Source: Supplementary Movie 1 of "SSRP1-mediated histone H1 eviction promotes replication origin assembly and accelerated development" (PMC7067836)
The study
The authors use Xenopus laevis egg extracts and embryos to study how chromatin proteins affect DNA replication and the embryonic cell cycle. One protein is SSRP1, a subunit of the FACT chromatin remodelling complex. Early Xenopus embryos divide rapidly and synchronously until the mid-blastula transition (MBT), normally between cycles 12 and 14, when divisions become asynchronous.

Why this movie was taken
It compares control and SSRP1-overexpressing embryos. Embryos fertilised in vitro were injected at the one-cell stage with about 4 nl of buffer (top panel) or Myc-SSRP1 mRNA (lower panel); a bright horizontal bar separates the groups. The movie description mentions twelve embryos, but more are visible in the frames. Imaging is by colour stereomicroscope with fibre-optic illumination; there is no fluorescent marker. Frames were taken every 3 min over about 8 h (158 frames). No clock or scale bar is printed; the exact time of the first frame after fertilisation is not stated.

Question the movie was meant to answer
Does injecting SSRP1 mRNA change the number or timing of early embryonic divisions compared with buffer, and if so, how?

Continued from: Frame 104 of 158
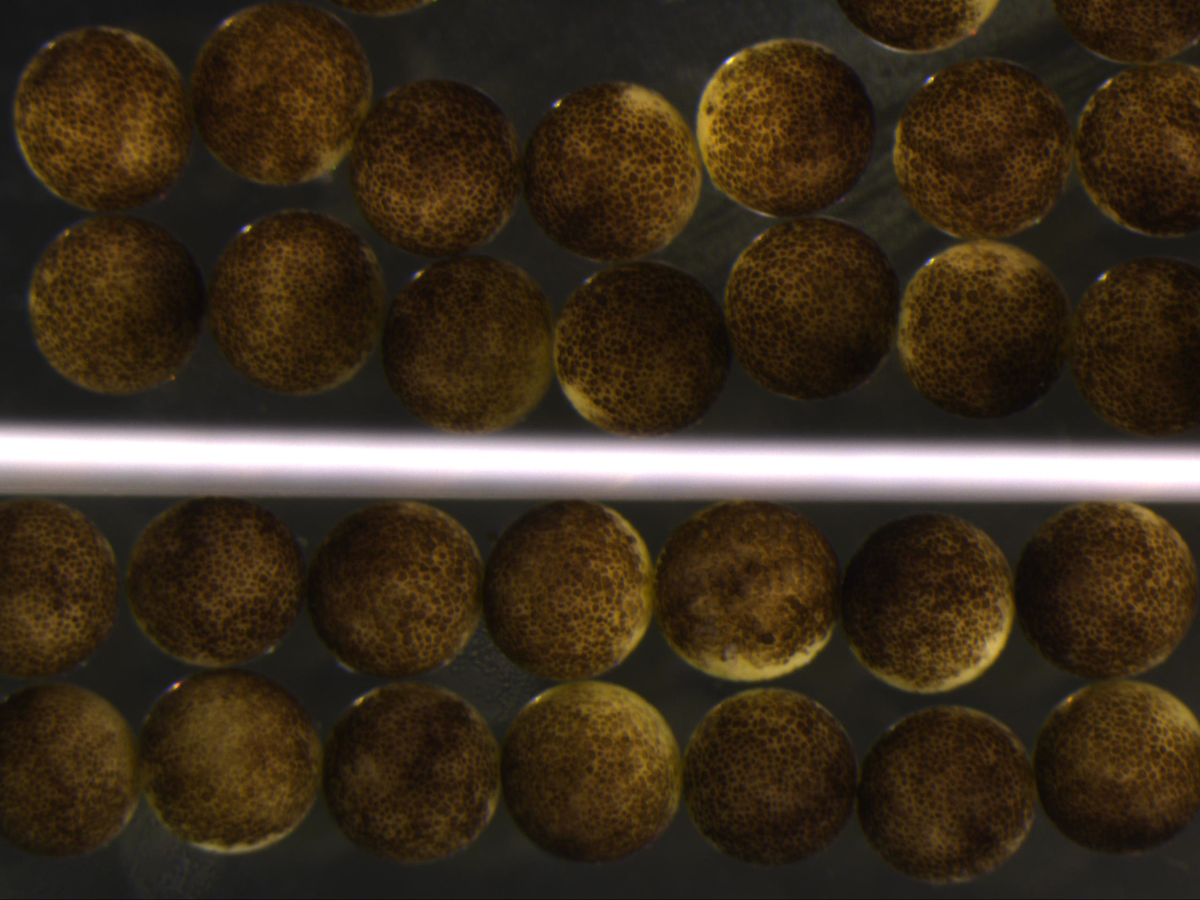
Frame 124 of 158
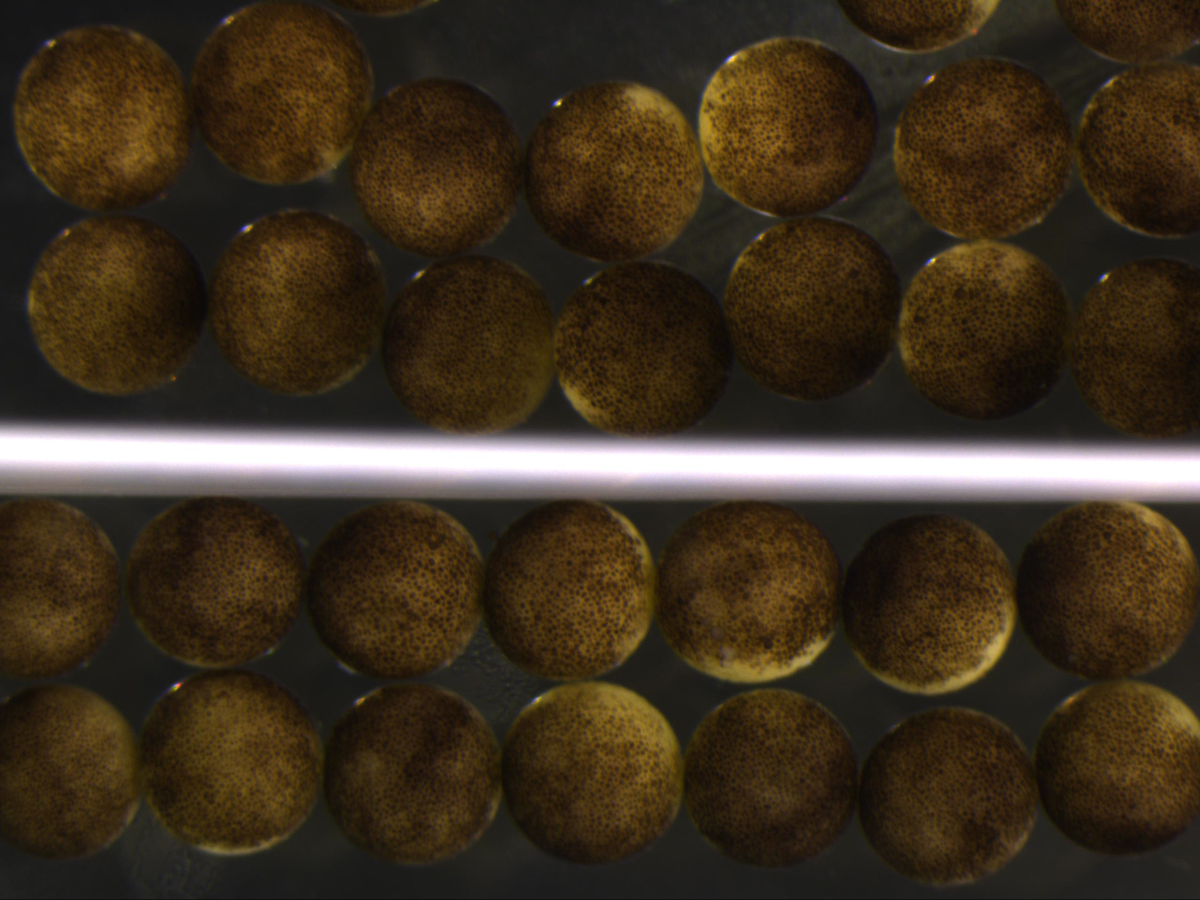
The embryos enter the MBT: their cycle lengthens and begins to lose unison. Animal cells in both groups undergo the thirteenth cleavage early in this hour, about 33 min after the twelfth in controls and 34 min in SSRP1 embryos, instead of the earlier 27 min. The fourteenth follows in most controls only after about 43 min and is just under way in many SSRP1 embryos. Each burst of division is weaker and broader than the last, with regions of one embryo now several minutes apart. In other *Xenopus* work, cycles 12-15 lengthen as four replication initiation factors are titrated by the growing DNA and CHK1 drives loss of one of them, Drf1 (PMC5505860); the movie shows the timing, not the molecules.

Spacing between surface cells falls by about 20% in the first half hour and by about 10% more later. A dark pair of large cells in one control shows the asynchrony directly: one begins to divide only after its neighbours' thirteenth cleavage, and the other stays whole.

SSRP1 embryos lengthen their cycle at the same round as controls. Several look slightly coarser, yet sizes overlap, and their lag, now several minutes, accounts for at least part of this. Prolonged fast cycling with SSRP1 is not seen here.

The lumpy SSRP1 embryo now has a smoother, finely divided animal surface, further evidence against a lasting arrest.

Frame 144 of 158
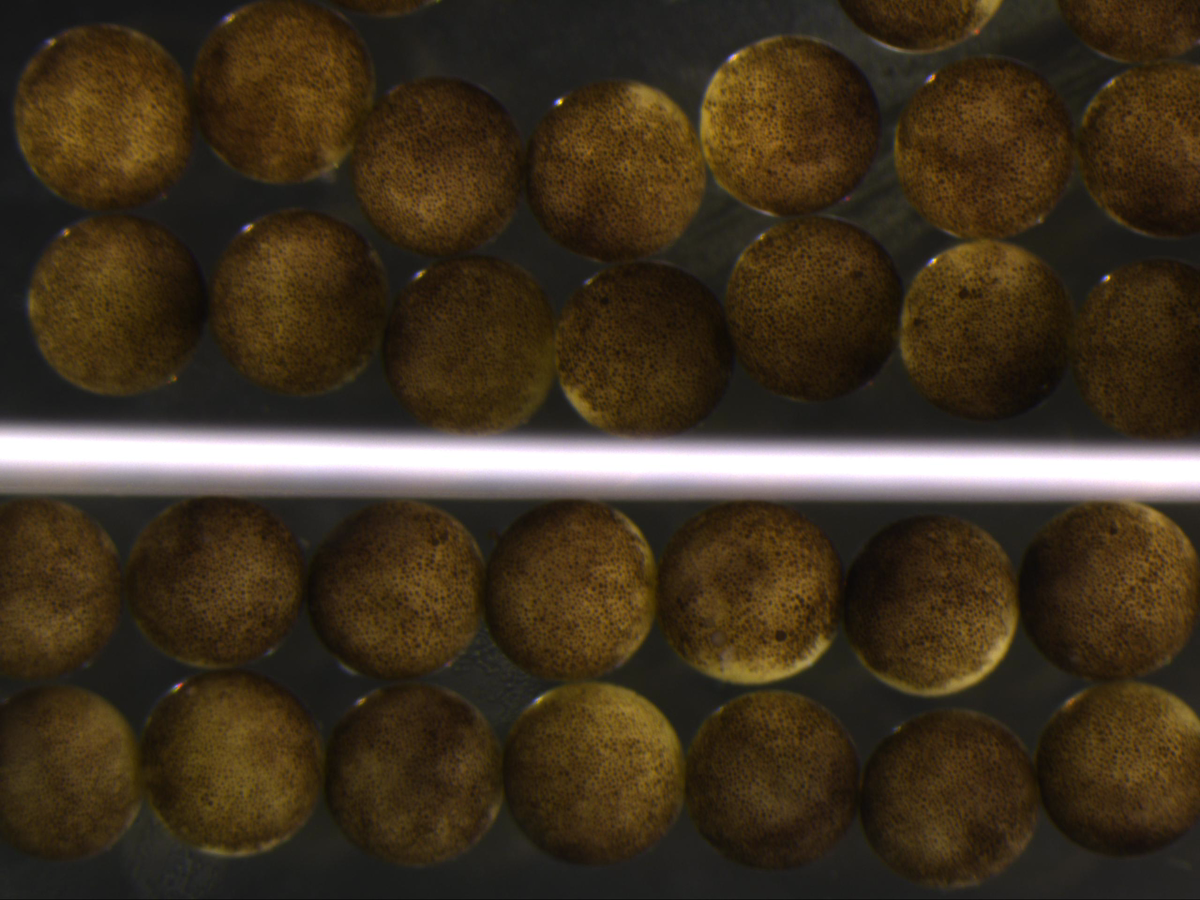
The slower SSRP1 embryos and some regions of the others finish the fourteenth cleavage, then the animal cells pause far longer than before, as expected once embryos have entered the MBT. In SSRP1 embryos this cleavage comes about 47 min after the thirteenth, against 43 min in controls, so SSRP1 has not kept the surface cells cycling fast. The surface mosaic becomes a little finer in the first half hour and then barely changes. Toward the end a faint rise in surface change, perhaps the start of another round, appears in some controls. The round is no longer a sharp shared step, which fits cells drifting out of phase, though cells near the limit of resolution would blur it too.

A few dark cells now stand out more. In one control, a dark group consists of one large cell, undivided for more than two hours, and smaller companions. The large cell has probably stopped cycling, and concentrated pigment may reflect contraction of its outer surface. Isolated dark cells also mark some SSRP1 embryos, including the formerly lumpy one, so they are not specific to SSRP1.

Several SSRP1 embryos remain slightly coarser than many controls, but they too become finer and sizes overlap. Their later fourteenth cleavage explains at least part of the difference.

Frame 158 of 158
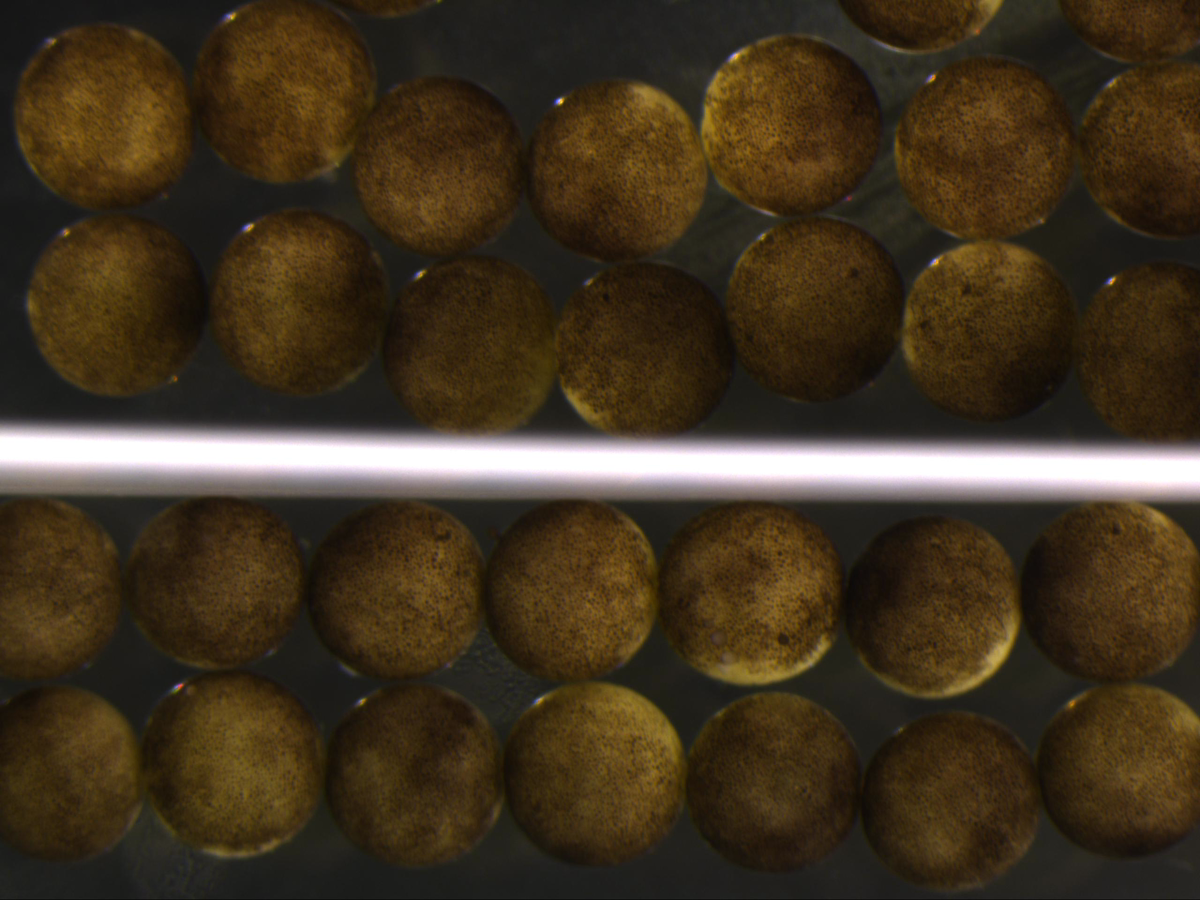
The animal cells pass through a last, weak round of change, probably a spread-out fifteenth cleavage, as expected just past the MBT. It centres about 75 min after the fourteenth in both groups and is smeared across the embryo, with regions peaking some 15-25 min apart where earlier rounds spread over about 3 min. The lockstep cycle has therefore probably broken down. Cells this small blur together, though, so this last round is the least secure of all.

Most SSRP1 embryos have textures within the control range, and their last round comes a few minutes later, like the rounds before it. No extra fast round appears among their surface cells. The formerly lumpy embryo is now about as fine as its group, apart from a few larger rounded or dark cells. Single dark cells in SSRP1 embryos and the large dark control cell persist without clearly dividing, so they have probably slowed or arrested.

SSRP1 therefore has not blocked cleavage, and surface cells of both groups lengthen their cycles at the same rounds. Because deep cells are hidden, total cell number and their cycle timing remain unknown.

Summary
A Xenopus embryo divides its egg using maternal cyclins, histones and replication factors, alternating S and M phases without growth. Both groups start mostly two-celled (frame 1, 0 min). Second furrows spread by about 12 min, and the unequal third cleavage is under way by 39 min. Fourth furrows ring the animal pole with about eight cells in most controls at 69 min (frame 24), while SSRP1 embryos lag by minutes. From the fourth to the eleventh cleavage, bursts of division recur every 27 min in both groups, giving a coarse mosaic at 189 min (frame 64, after the eighth). The cycle then lengthens: in controls about 28 min from eleventh to twelfth, 33 min to the thirteenth and 43 min to the fourteenth (near frame 121), and about 75 min to a faint, spread-out fifteenth near frame 146. Regions of one embryo divide within about 3 min until the twelfth, then drift apart. This is MBT entry; in other work, titrated replication factors and CHK1-driven loss of Drf1 lengthen cycles 12-15 (PMC5505860). The fifteenth is near the limit of resolution.

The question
For animal surface cells the movie answers fairly well. SSRP1 injection does not block cleavage or change the pre-MBT pace (27.3 against 27.1 min per cycle). Its embryos start about 3 min late, probably before much Myc-SSRP1 was made, and keep that offset. They pass through the same rounds and lengthen at the same ones: 34 min to the thirteenth and 47 min to the fourteenth, slightly longer than controls. A delayed MBT should instead have kept these intervals short, so I see no extra fast round. Divisions within an SSRP1 embryo spread slightly less at the thirteenth and fourteenth rounds, which could hint at retained synchrony, but the groups are not clearly separated. The late coarseness of several SSRP1 embryos fits their lag. Deep cells and total cell number are hidden, so an effect there, or later, remains possible. Counting dissociated cells past frame 158, with Myc-SSRP1 levels checked, would decide.

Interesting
Isolated dark cells stand out late in both groups (clearest in frame 158). In one control, a dark cell and its neighbour sat out the twelfth cleavage (near frame 97); one divided late, and the other stayed undivided to the end. They may have arrested, be dying, or have concentrated pigment by apical constriction. I am fairly sure of the missed divisions, but not of the cause. Live histone and membrane reporters, with caspase staining, would separate these.

One SSRP1 embryo had a partial groove in one blastomere at frame 1, loose rounded cells at frame 64, the slowest early cycle (about 28 min) and the latest fourteenth cleavage (frame 131), but a mostly fine surface at the end. Early damage may have weakened adhesion, followed by partial repair. A second SSRP1 embryo with a similar groove cleaved normally, so the groove alone does not predict this, and an SSRP1 link is weak. Cadherin imaging and a dose series including control mRNA would test it.

Many embryos in both groups widen by 2-3 per cent by frame 80, and their pigmented surface covers more of the pale side. Blastocoel inflation and early animal spreading could explain this, but flattening or rotation could too; I am moderately sure. Side-view imaging, or blocking the sodium pump that helps fill the blastocoel, would test it.

